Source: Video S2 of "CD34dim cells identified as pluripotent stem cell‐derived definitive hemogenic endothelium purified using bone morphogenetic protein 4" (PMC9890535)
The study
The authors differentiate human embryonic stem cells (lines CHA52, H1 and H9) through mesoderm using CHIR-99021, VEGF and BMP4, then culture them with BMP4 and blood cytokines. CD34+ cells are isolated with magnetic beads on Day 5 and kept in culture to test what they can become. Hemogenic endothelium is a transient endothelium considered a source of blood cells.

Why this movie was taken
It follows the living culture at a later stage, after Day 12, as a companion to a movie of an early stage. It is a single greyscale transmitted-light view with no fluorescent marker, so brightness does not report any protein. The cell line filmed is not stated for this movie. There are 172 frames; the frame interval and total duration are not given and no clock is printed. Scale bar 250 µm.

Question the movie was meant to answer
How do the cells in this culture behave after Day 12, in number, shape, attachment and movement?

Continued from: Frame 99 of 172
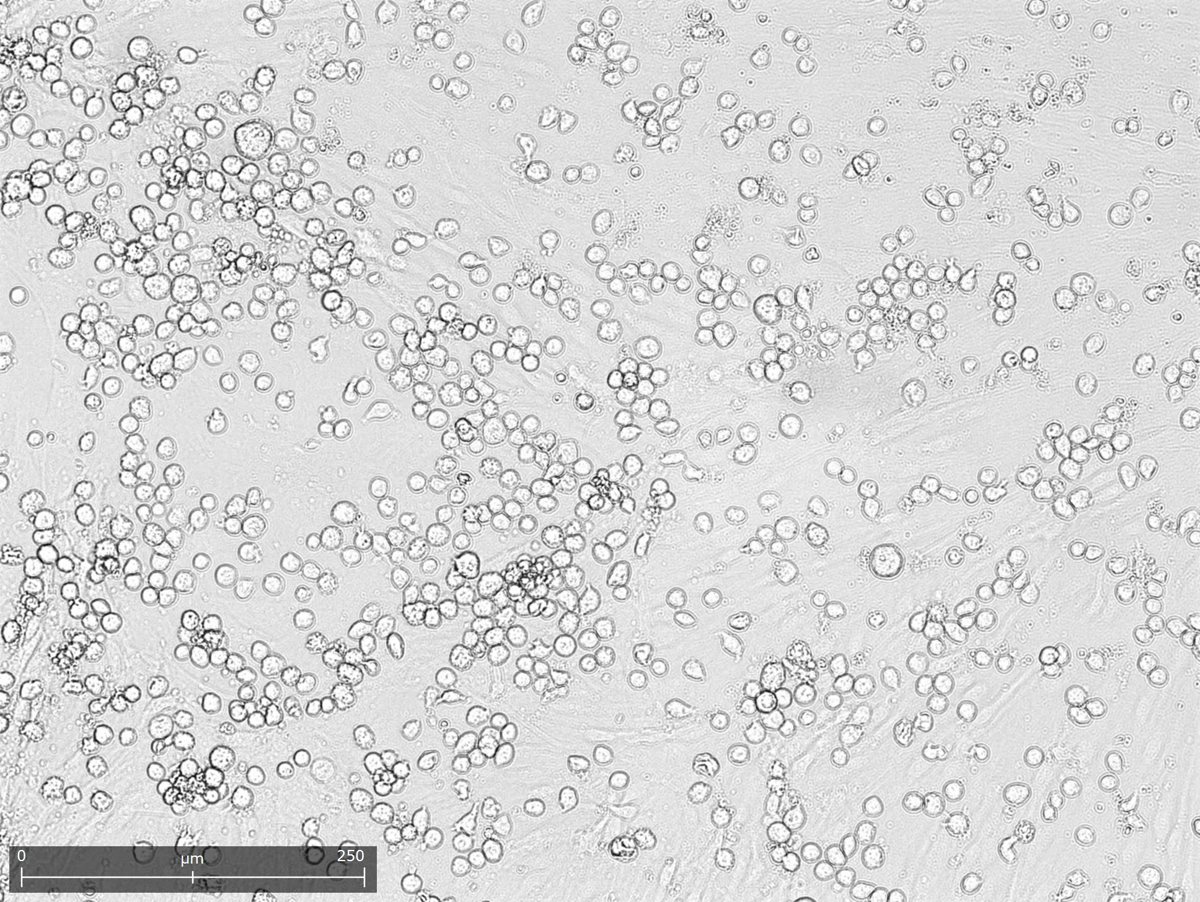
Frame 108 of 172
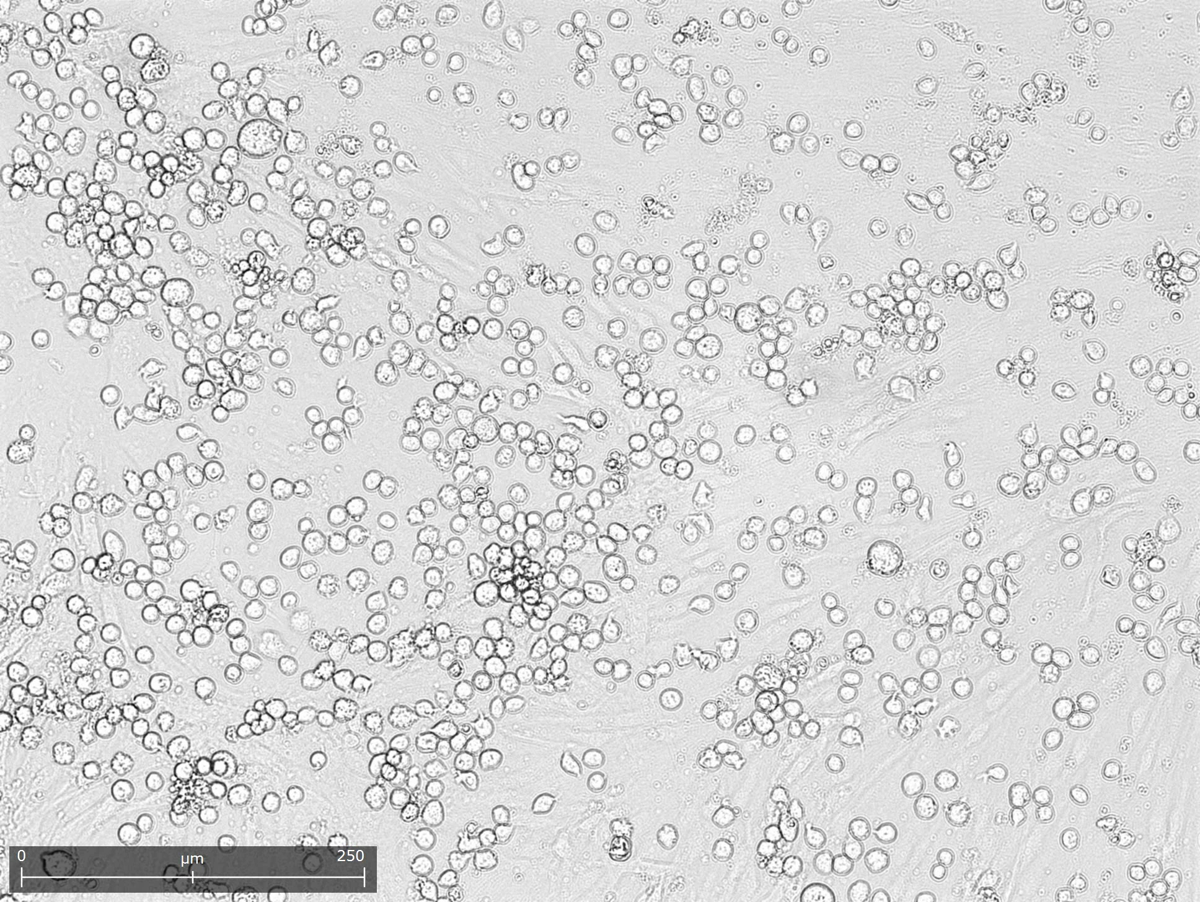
The round cells are redistributing and dividing, partly filling the clearing that separated the upper-left crowd from the lower groups. At the lower right a round cell splits into two around frame 101, and right of centre another does so around frames 108–109; round outlines rise by about 5%. The sheet below the large upper-left cell thins around the middle of the interval. A column of cells then extends down into the clearing, and others spread in from below. The large upper-left cell and the large smooth cell right of centre barely shift, so uniform medium flow is a poor explanation. Weak attachment with local crawling or tugging fits better, though neither force is measured.

Retention is uneven. The lower central rosette stays tightly stacked while the one above it opens, and a granular clump in the upper-left crowd keeps a knot of cells as the surrounding sheet moves away. Sticky debris may hold these cells. At the edge of the clearing, an elongated cell bends and then gathers into an angular knot, suggesting cytoskeletal remodelling. The aligned layer remains anchored. Because sisters stay in contact after cleavage, some touching pairs are daughters, though cells that meet by chance look the same.

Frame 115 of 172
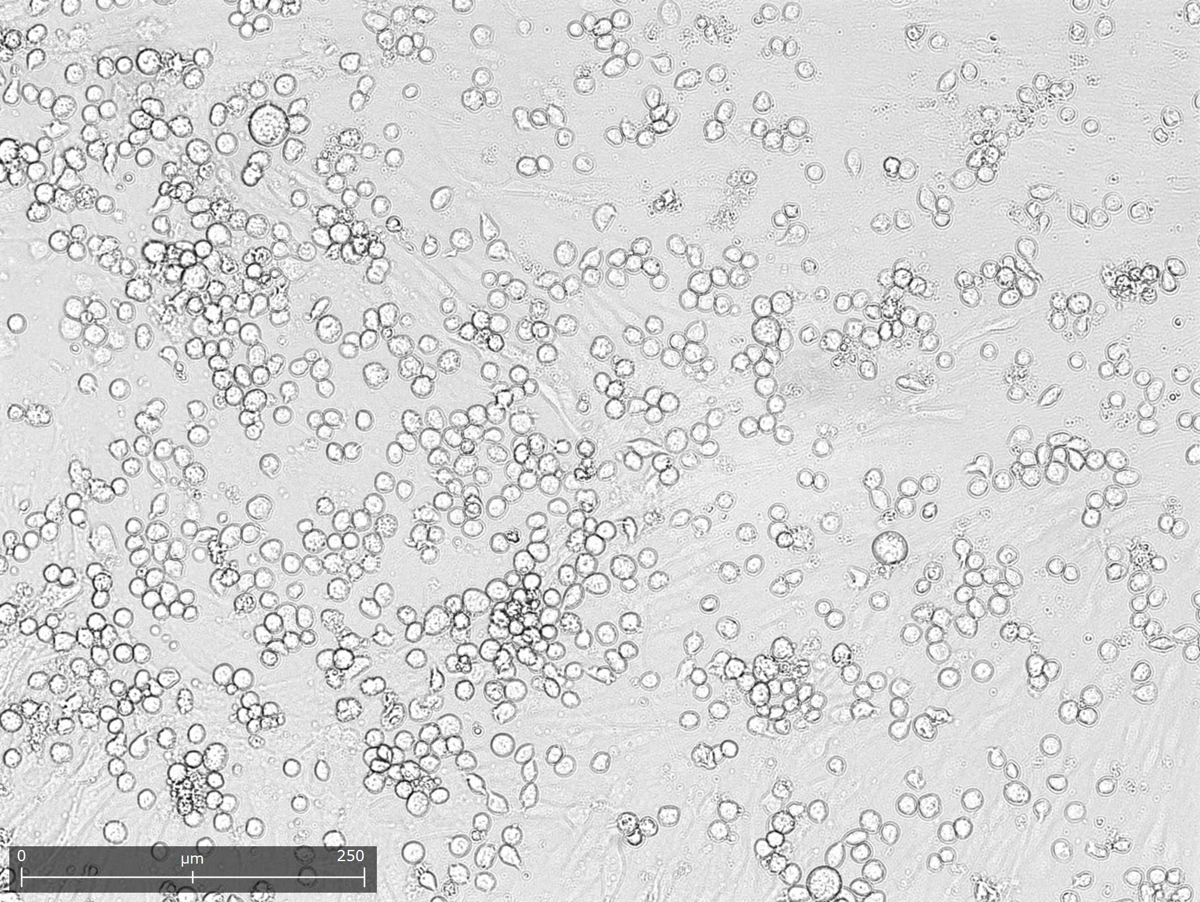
The round cells again gather locally while nearby groups loosen, supporting weak, reversible adhesion. Below and beside the large upper-left cell, they draw into a stacked pile early, partly open, then repack before ending as a looser column, with the area to its left nearly emptied. Cells therefore leave one site as they crowd another, so the denser column is mainly redistribution. In the lower centre, a loose strand breaks up while the group below it condenses into a rosette; a third group to its right also tightens. The main central rosette stays stacked, so its contacts outlast most others.

At the clearing's edge, angular cells alternate between stretched and compact forms, fitting repeated actin-driven gripping and release, though this unlabelled view cannot show actin. The large cells barely shift and do not cleave. The lower-left granular clump keeps some round cells, but its ring is incomplete, so retention there is only partial. The aligned layer stays anchored. Division continues at the right, where a round cell becomes two-lobed and then a pair around frames 111–112, but the interval is too short for the total to change clearly.

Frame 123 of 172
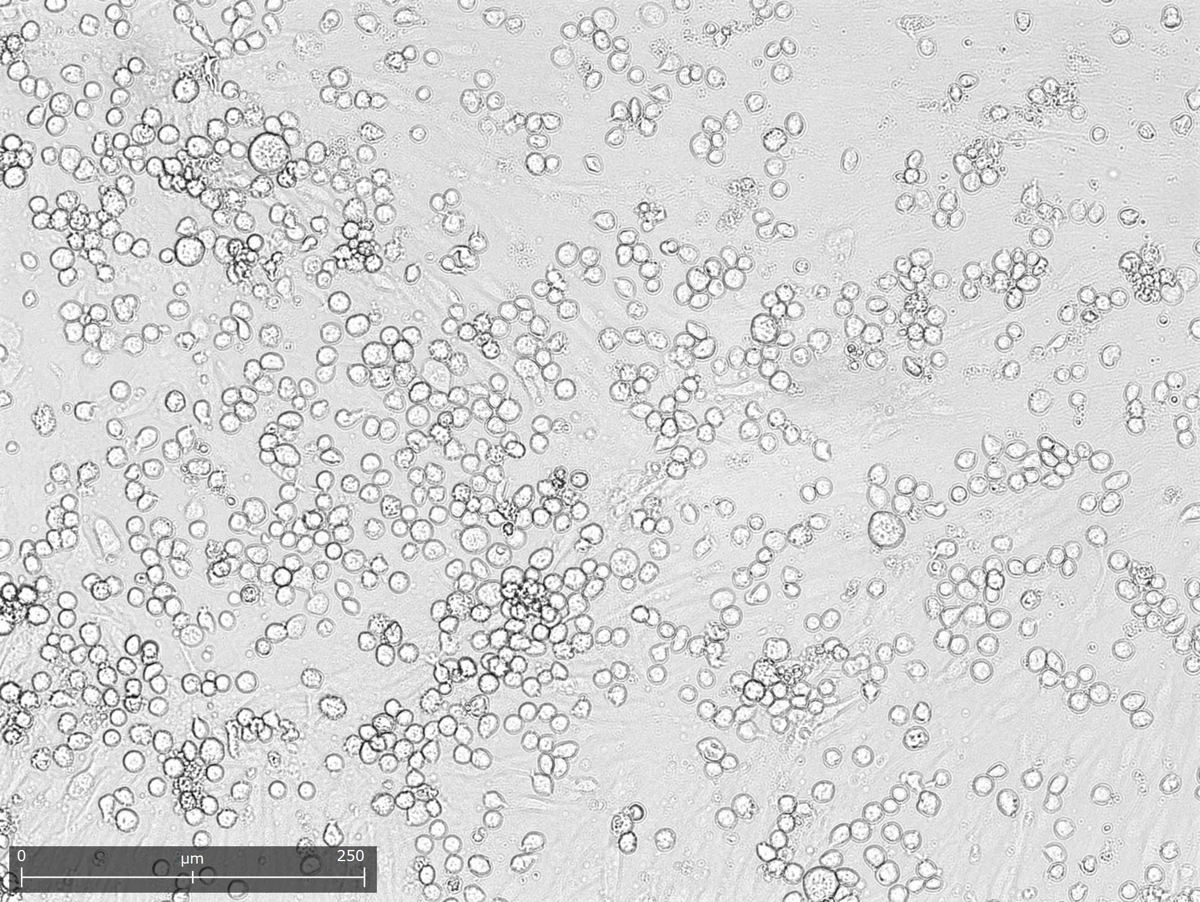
The round cells break out of the column below the large upper-left cell and spread into the clearing. The column first narrows and lengthens. Its lower end then separates as a small stacked clump, which loosens into a thin, single-layered sheet that merges with cells from the central crowd. Stacking therefore seems to be a brief stage of relocation here, probably because weak cell-cell contacts let cells travel together before letting go. Crawling, tugging and local fluid movement remain possible drivers.

Where the column began, two dark, granular knots keep cells around them, supporting local retention by sticky debris or shared attachment. The main central rosette also stays stacked, while the group below it loosens and cells pile up at the left edge. The large upper-left cell moves about one small-cell diameter, and the large smooth cell drifts away and back; both remain round and whole. The aligned layer stays anchored. Proliferation adds to redistribution and unstacking in filling the field: round cells cleave into pairs at the lower edge and right edge around frame 116 and below the centre around frame 117, and round outlines rise by several per cent.

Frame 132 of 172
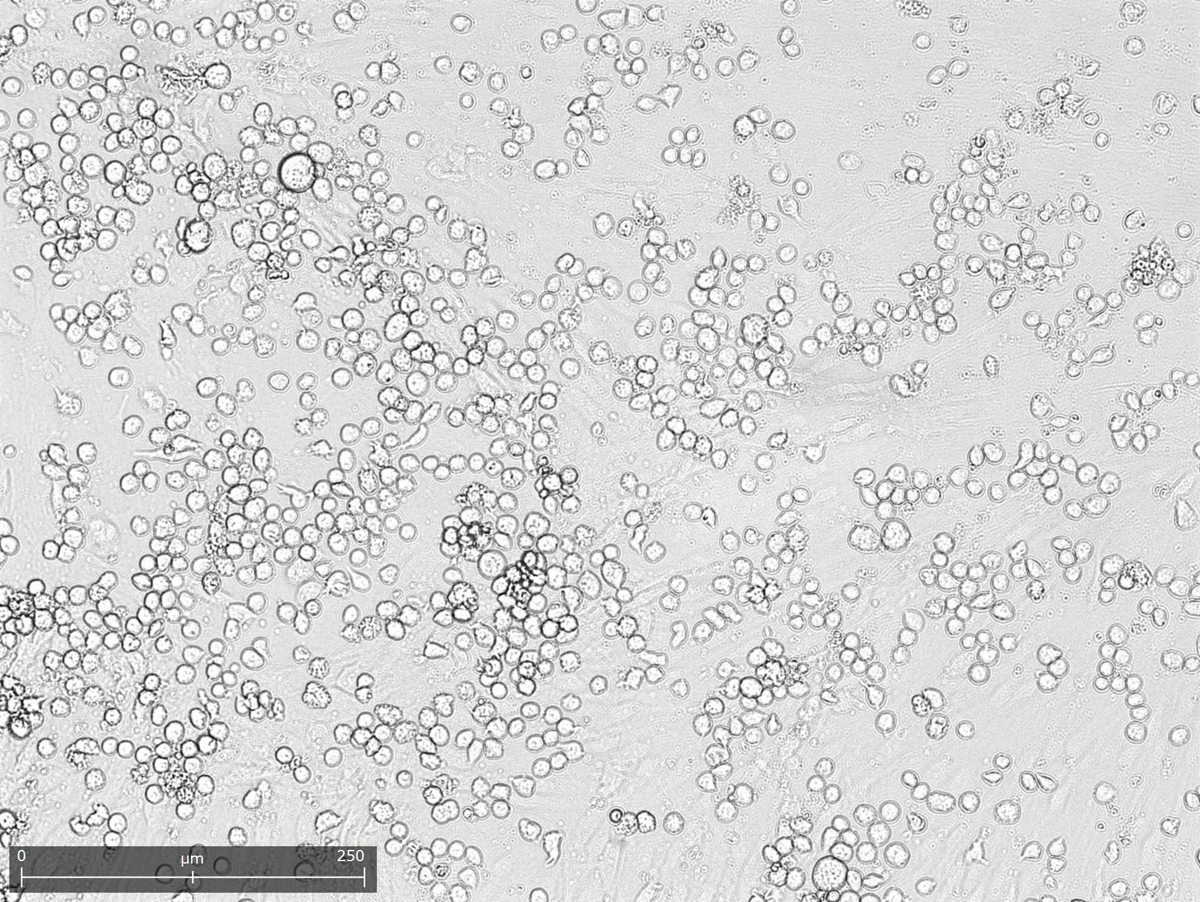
Both of the largest cells in view enter division almost together, and neither completes it normally. Right of centre, the large smooth cell is round and finely granular at frame 124, breaks into about four lobes at frame 125, and shows three rounded bodies at frames 126–128; two of these then merge, leaving two large cells from frame 129. In the upper-left crowd, the other giant cell lobes deeply at frame 125, is still two-lobed at frame 126, and is one round cell again by frame 127. This is the same cell that lobed and rejoined around frames 40–45, about 85 frames earlier. Repeated mitosis with failed or partial cytokinesis fits endomitosis, by which megakaryocytes become polyploid (PMC3021501), though identity and DNA content are not shown.

Among ordinary-sized cells, one at the upper right cleaves around frame 132. Meanwhile the round cells sort from the loose sheet in the clearing into separate groups: one band condenses below the large upper-left cell, another patch packs left of centre, and nearly bare substrate opens between them, probably through weak adhesion with crawling or tugging. The main central rosette stays stacked and gains a granular knot. The aligned layer stays anchored.

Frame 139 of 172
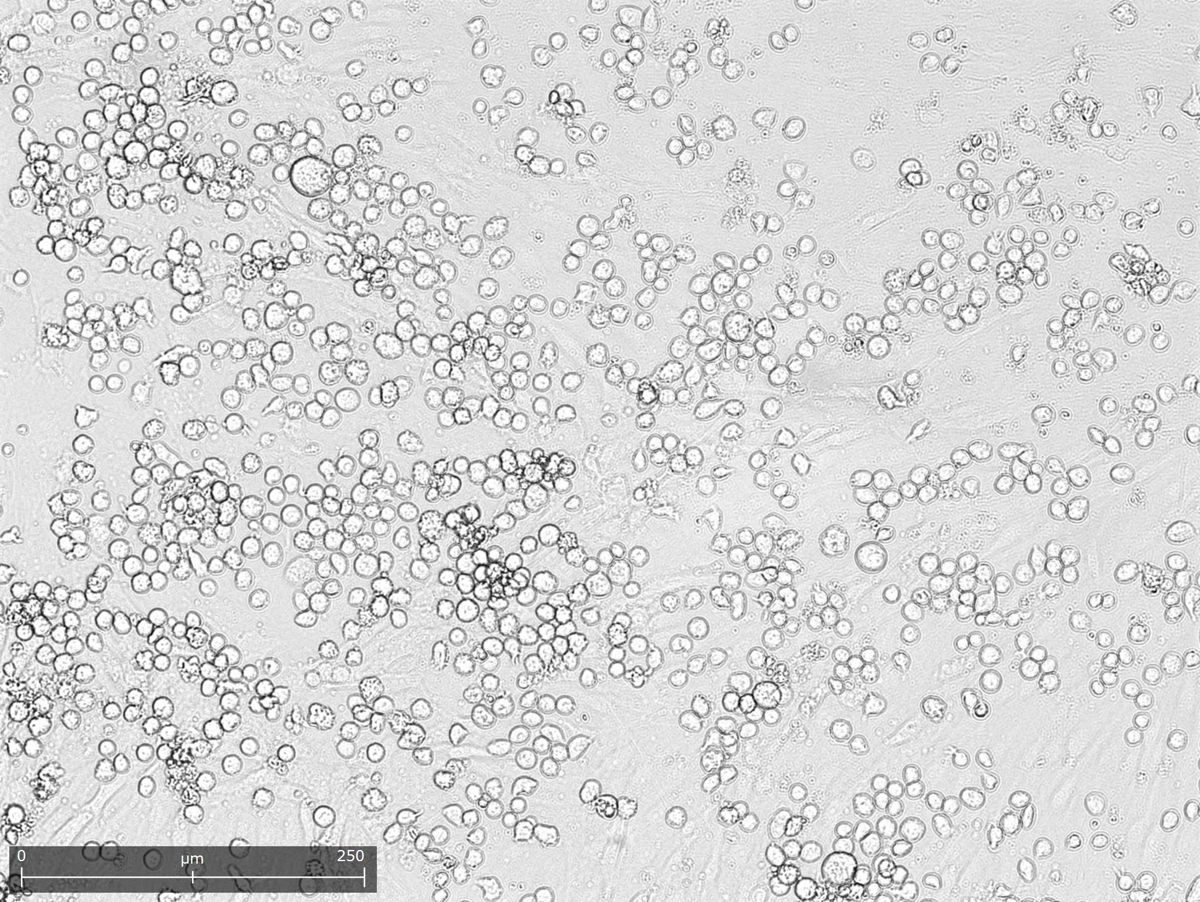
The round cells left of centre now gather around a granular core, so local retention competes with the general loosening. Their open patch tightens into a partly stacked mound by the middle of the interval, then relaxes into a rosette that still surrounds the core. Sticky debris from dying cells, or a shared attachment site, probably anchors this group. The main central rosette, which also contains granular material, again stays stacked, and a short dense bar forms just above it. Away from such cores, the band below the large upper-left cell opens into loose rows and fills much of the bare gap, while the stacks at the lower left edge spread out and leave new clearings.

The two large cells produced by the multipolar division right of centre move slightly apart, one smooth and round, the other paler and more granular. Their separation shows that this cleavage was at least partly completed, and their different surfaces suggest that the products are not equivalent. The large upper-left cell stays whole after its failed division, and the aligned layer remains anchored. Near the left edge, an ordinary round cell divides around frame 133. Redistribution explains most of the visible change, with slow growth beneath it.

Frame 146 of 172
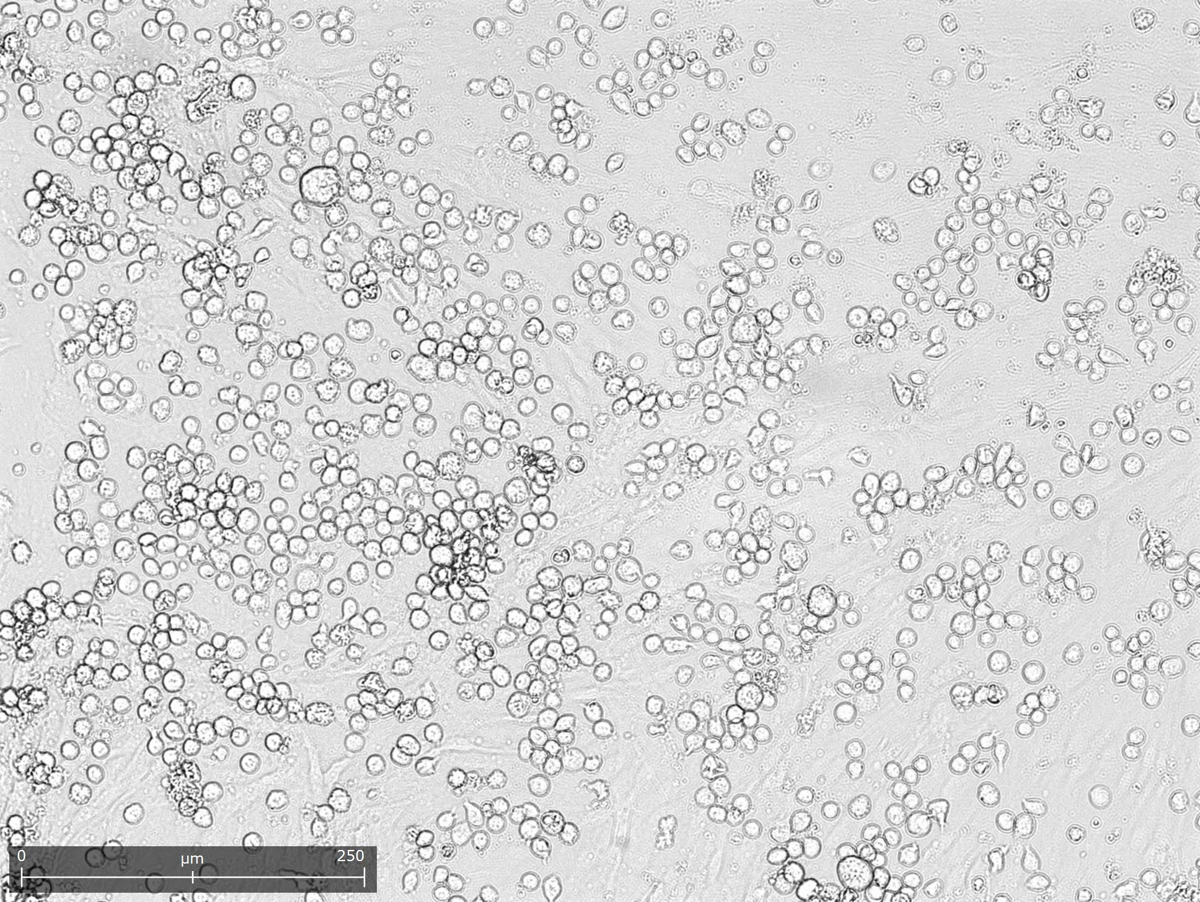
The round cells consolidate around existing sticky cores while those between them spread out. In the centre, the rosette and the granular knot above it join early into a tall, stacked column, which then shortens and broadens without dispersing. The left rosette tightens and relaxes around its core, supporting local retention. Cells right of the central stack instead string into looser chains, and the gap above the left rosette partly fills. The upper-left crowd packs into a sheet, then loosens, so redistribution still explains most of the change.

In that gap, a broad, thin, fan-shaped cell briefly spreads on the substrate, draws in, and is soon lost within a compact, angular group. This probably reflects actin-driven spreading and retraction, as in macrophage-like cells, though identity is unproven.

The large smooth cell right of centre drifts about two of its diameters without dividing again, showing that it remains weakly attached, and its granular sister stays nearby. The large upper-left cell stays whole, and the aligned layer remains anchored. Below and right of centre, an ordinary round cell elongates and splits into two around frames 141–142, so division continues, although the total hardly changes over so few frames.

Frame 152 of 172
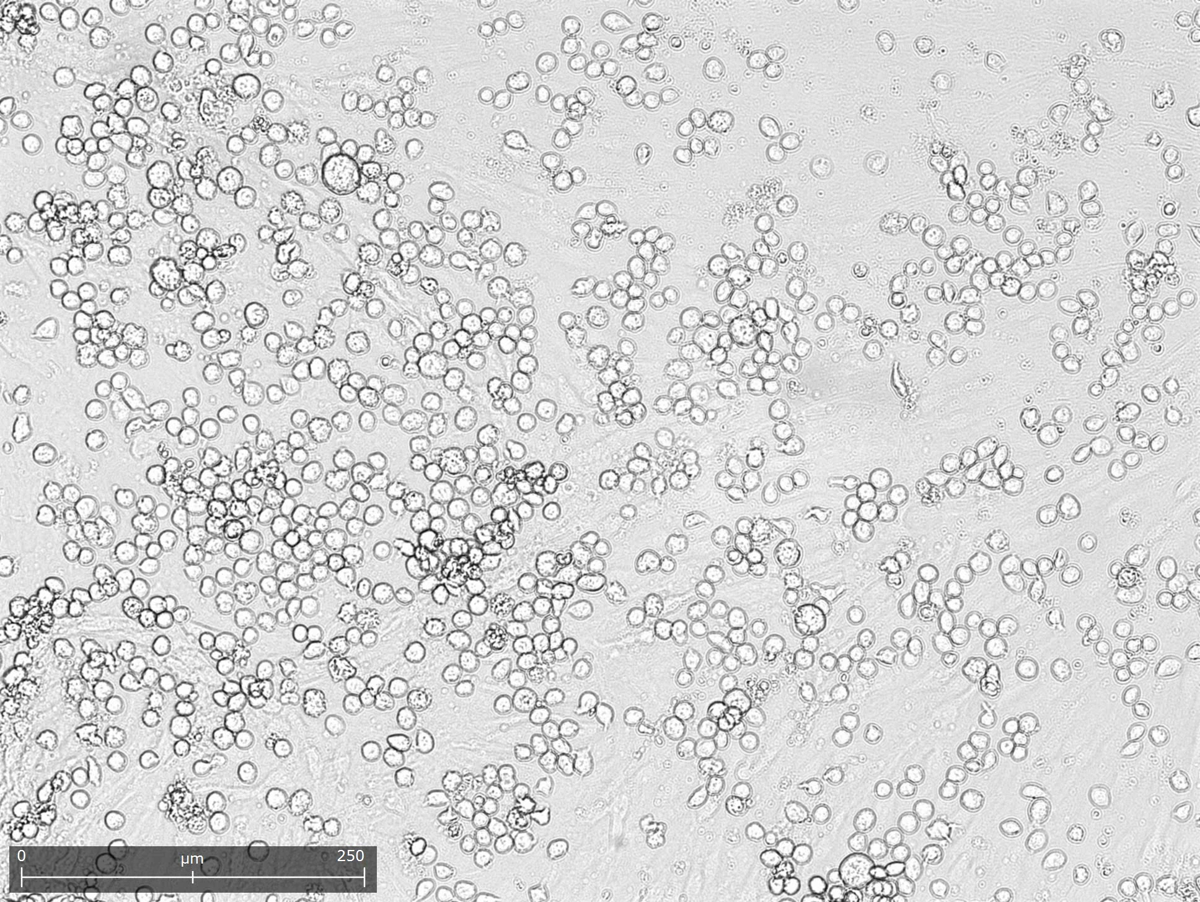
The round cells still cluster around granular cores, but these cores move and combine, so the cores are not fixed anchors. Left of centre, small granular clumps appear beside the rosette, and by the end they and the rosette form one broad, crowded mound. Sticky debris from dying cells could bridge neighbours this way, though motile cells may also carry it. The central stack first rounds up and stays dense, then opens late into a slanting arc that reaches toward the granular knot above. Even these long-lasting contacts are therefore loose enough to rearrange.

In the upper-left crowd, an enlarged granular cell becomes distinct as its group shifts leftward, with a dark clump at its side. Debris handling by a macrophage-like cell is possible, but uptake is not visible. In the open area right of centre, an angular cell narrows into a thin spindle, probably by cytoskeletal remodelling. Both largest smooth cells drift only slightly and stay whole, and the aligned layer remains anchored. Round outlines rise by several per cent, and a cell in the upper-left crowd appears to cleave around frame 150, so the denser patches reflect growth as well as regrouping.

